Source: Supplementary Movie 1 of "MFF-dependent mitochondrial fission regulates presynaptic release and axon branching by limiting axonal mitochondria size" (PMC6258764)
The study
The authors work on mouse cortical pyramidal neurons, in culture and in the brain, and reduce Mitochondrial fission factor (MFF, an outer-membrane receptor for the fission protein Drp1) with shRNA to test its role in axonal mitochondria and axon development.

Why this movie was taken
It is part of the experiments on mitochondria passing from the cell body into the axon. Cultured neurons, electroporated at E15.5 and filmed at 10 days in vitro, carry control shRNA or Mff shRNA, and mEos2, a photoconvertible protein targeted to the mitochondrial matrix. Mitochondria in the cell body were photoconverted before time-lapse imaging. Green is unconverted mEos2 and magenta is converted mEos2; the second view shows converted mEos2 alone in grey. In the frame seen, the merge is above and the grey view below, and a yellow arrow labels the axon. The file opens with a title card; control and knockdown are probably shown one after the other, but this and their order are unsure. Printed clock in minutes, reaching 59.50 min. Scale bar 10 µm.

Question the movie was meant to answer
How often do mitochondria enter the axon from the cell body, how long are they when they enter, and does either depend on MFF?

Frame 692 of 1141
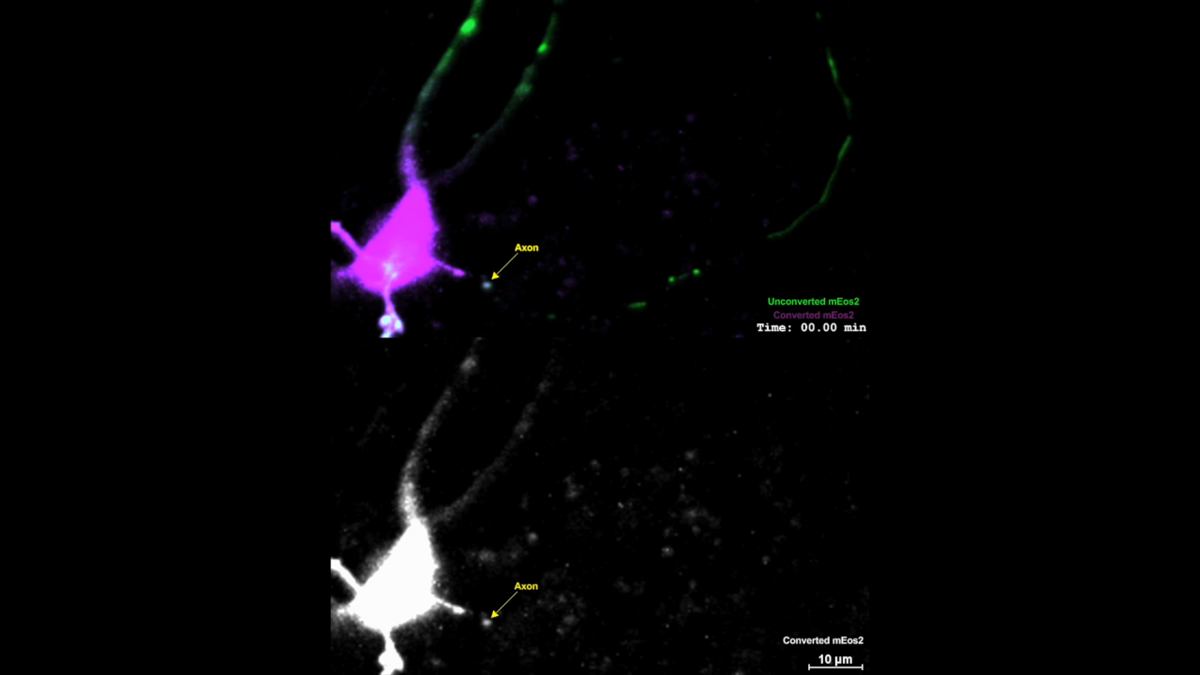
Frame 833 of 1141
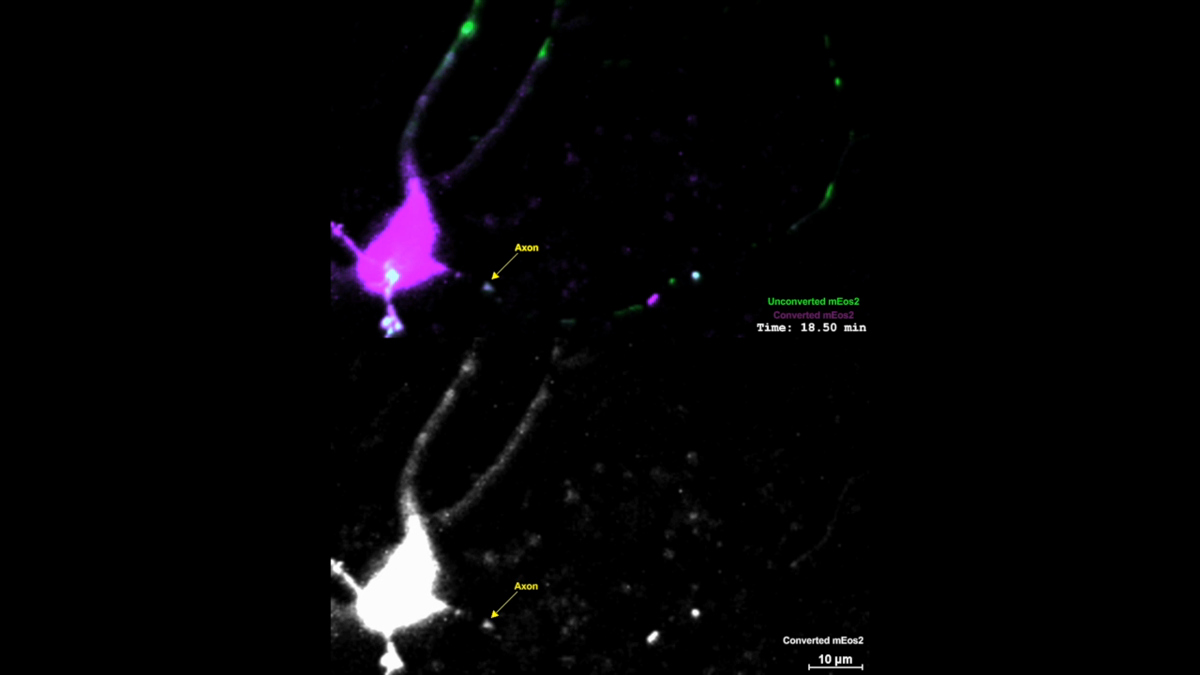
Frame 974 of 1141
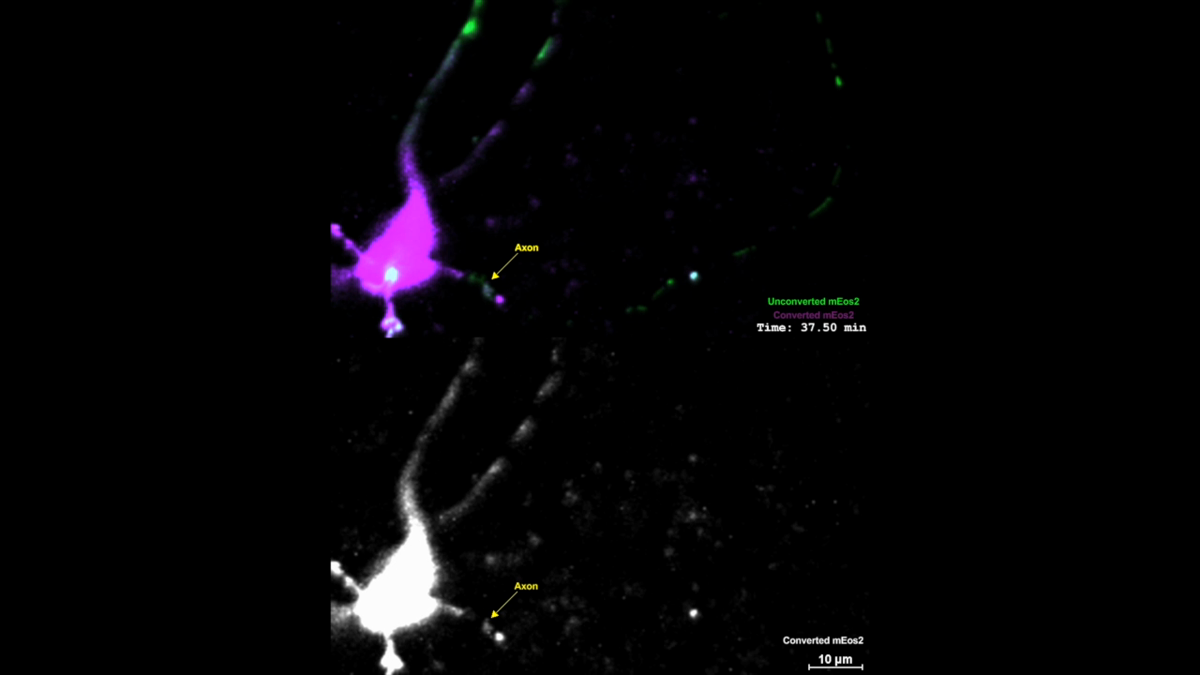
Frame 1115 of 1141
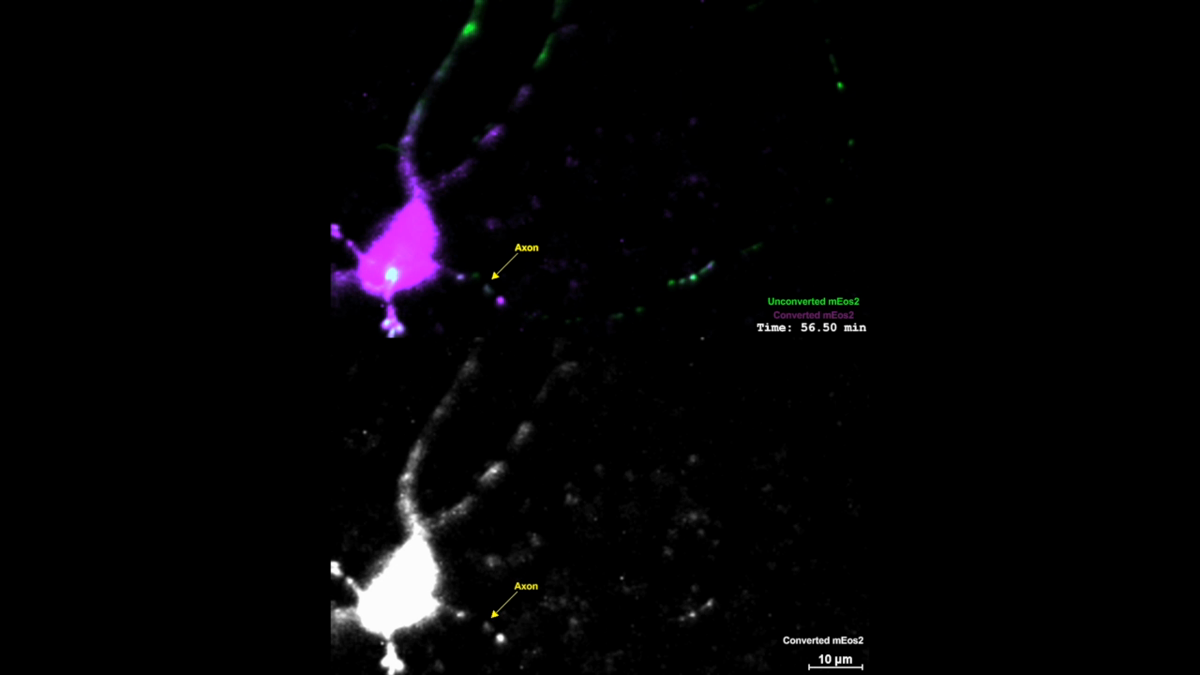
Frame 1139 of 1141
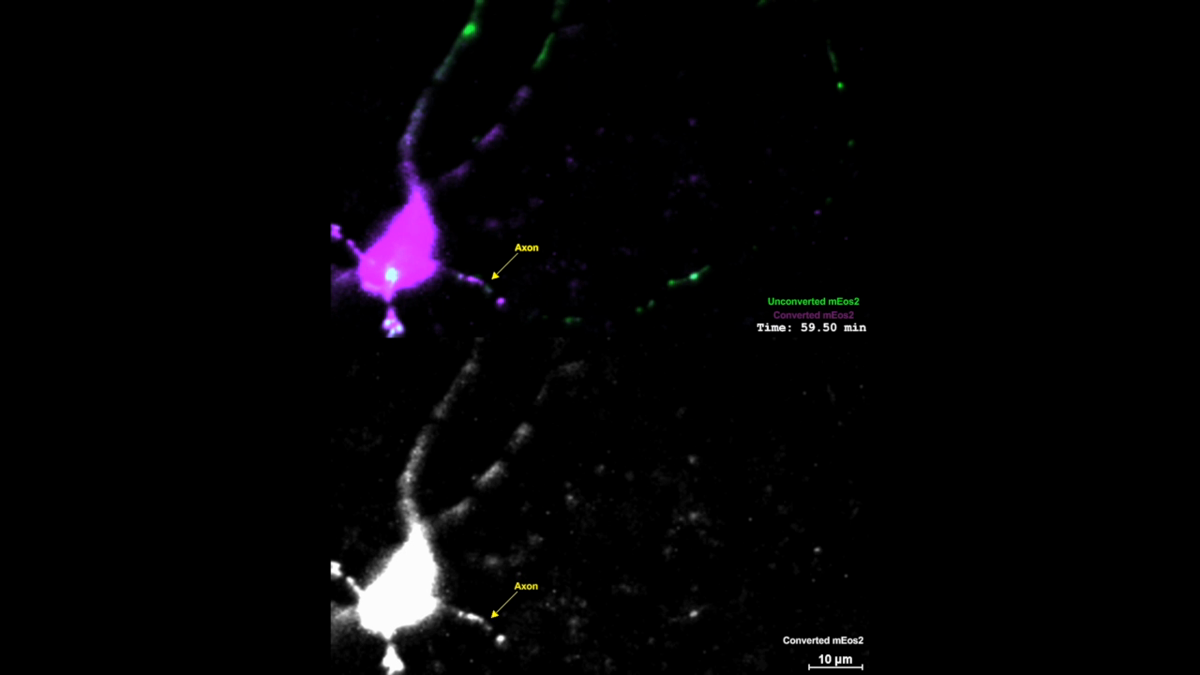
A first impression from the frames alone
A continuous dendritic stretch breaks up progressively from far end toward the cell body while the neighbouring dendrite stays continuous. Seen: converted signal fills this dendrite almost continuously through about 18.5 min. A gap appears far out by 21 min, more appear by 25 and 29.5-33.5 min, and the proximal part is divided by about 46.5-51 min; the pieces remain nearly in place and become better defined. The thicker dendrite of the same cell stays largely continuous. Inference: substantial fission, or local contraction, persists in one dendrite despite reduced MFF, and it may advance inward. Other Drp1 receptors could act here, as could a calcium or light-stress response confined to one branch. An inward order and branch specificity are not explained by the background.

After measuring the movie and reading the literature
One dendrite's mitochondrial thread breaks into pieces
In one dendrite of one neuron treated to reduce MFF, the nearly continuous mitochondrial signal opened four lasting gaps within an hour, in order from the far end toward the cell body, most likely ordinary fission or separation of neighbouring mitochondria, since a dendrite of the control neuron also snapped.

What could not be tested comes first: no Drp1, calcium or light-dose data exist, and the knockdown level in this cell is unknown. The test of matrix continuity came out mixed.

The break-up itself is real. By one automatic rule, the thin dendrite of the one Mff shRNA cell opens four lasting gaps in an hour, the thick dendrite none, and one control dendrite one in half an hour. The four lie about 37, 29, 20 and 10.5 µm from the base, and open at about 13, 20.5, 33 and 45.5 min (scale). They are dark in both mEos2 forms, so unconverted mitochondria do not fill them. Focus and drift do not explain them.

Several measurements narrow the finding. A separate green mitochondrion already sat at the far end at time zero, so the second gap may be two neighbours parting. At the third gap, signal lost from the core appears in the proximal piece, but at the second much is not recovered locally, and at the fourth the local total rises 19%. Early filling of the stretch within minutes argues for a connected matrix. Yet the outer piece had stopped following its neighbour before the third gap opened, and after the fourth both ratios sit at the display floor. Next to the fourth gap, the two pieces did change together beforehand, the best sign of one mitochondrion there.

The contrast with the thick dendrite is weaker than claimed. It is full of moving material, gives brief gaps under a 2-min rule, and notches at 57-60 min. Two late distal losses of converted signal also break the strict inward order.

The best explanation is ordinary: fission of long mitochondria, parting of neighbours, or both, then retraction (about 80% together). The control dendrite snaps too, and the rate per length is similar, roughly 0.13 against 0.10 per µm per hour, though from one and four events. Light stress may contribute; that is untested.

The source paper already shows gapped dendritic mitochondria in control culture and unchanged length and occupancy with Mff shRNA in fixed dendrites. The final state here, 73% filled, is within that range. Its figure for this experiment plots axonal entry only. What remains new is the time course in one dendrite and its inward order at near-equal steps. Four gaps fall in that order by chance once in 24, and the pattern was chosen afterwards.

A decisive test would be kymographs of many dendrites, control and knockdown, at two light doses, with local photoconversion to test continuity before and after each gap.

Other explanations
1) End-to-end separate mitochondria moving apart at some gaps: ~60% for gap 2, ~35% for gap 3, ~15% for gap 4; as the whole story ~20%. For: early green distal unit, early loss of exchange at gap 3. Against: fast filling of the stretch at the start. 2) Light or photoconversion stress as a contributor to the same events, ~35%. For: soma photoconversion, 121 two-colour images, thick-dendrite activity index lower after 40 min (0.11-0.20, from 0.19-0.30). Against: control had about 183 images in 30 min and 1 lasting gap; its light power is unknown. Untested. 3) Pearling with an unseen thin thread, ~10%: black level is clipped, residual 6.6 levels at gap 4; gap 2 residual near 0. 4) Dendrite beading with cytosolic mEos2, ~3%: transverse width unchanged (7-10 px). 5) Drift, focus, bleaching, display, ~3%. 6) Unconverted mitochondria in the gaps: excluded for gaps 2-4 (green ~0-1); gap 1 also dark in green by 14-16 min. 7) Inward calcium or damage wave, ~5%, untested.

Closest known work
Nearest, opened: PMC6258764 (source). Same: dendritic mitochondria are not longer with Mff shRNA and show gaps. Differs: fixed tissue, no time course; what is left as new is the real-time view in 1 dendrite and its inward order. PMC10923867 (opened, passages): activity-dependent dendritic fission through CAMKK2-AMPK, Mff and Mtfr1l; Mff is needed there, no serial breaks in the passages read. PMC9343354 (opened, passages): MFF-dependent dendritic fragmentation after amyloid oligomers; different trigger, 15-min sampling. PMC3368829 (opened, passages): photoconverted mitochondria in motor neurons mix by fusion. PMC11853634 (opened, passages): laser exposure gives pearl-necklace mitochondria when fission factors, MFF included, are depleted; fibroblast-specific, red dyes, membranes intact. PMC10998583, PMC13627768: abstracts only, not opened.

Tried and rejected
Rejected: green mitochondria filling the gaps, focus loss, drift, repeated frames, bead swelling. Withdrawn from my first version: that the matrix ratio proves gap 3 cut a continuous matrix (exchange had already stopped by 21-32 min); that the pieces at 'later gaps' stopped sharing (gap 4 is at the display floor); that signal simply moves to neighbours at every gap (true only at gap 3). The gap rule was checked on a visible case: it finds the control snap seen by eye in a check. Not testable here: cause, light dose, Drp1, calcium. First scale estimate (2.3 px/µm) was a cropping error. Literature searches returned no report of serial inward break-up with Mff reduced; coverage is limited to titles and abstracts.

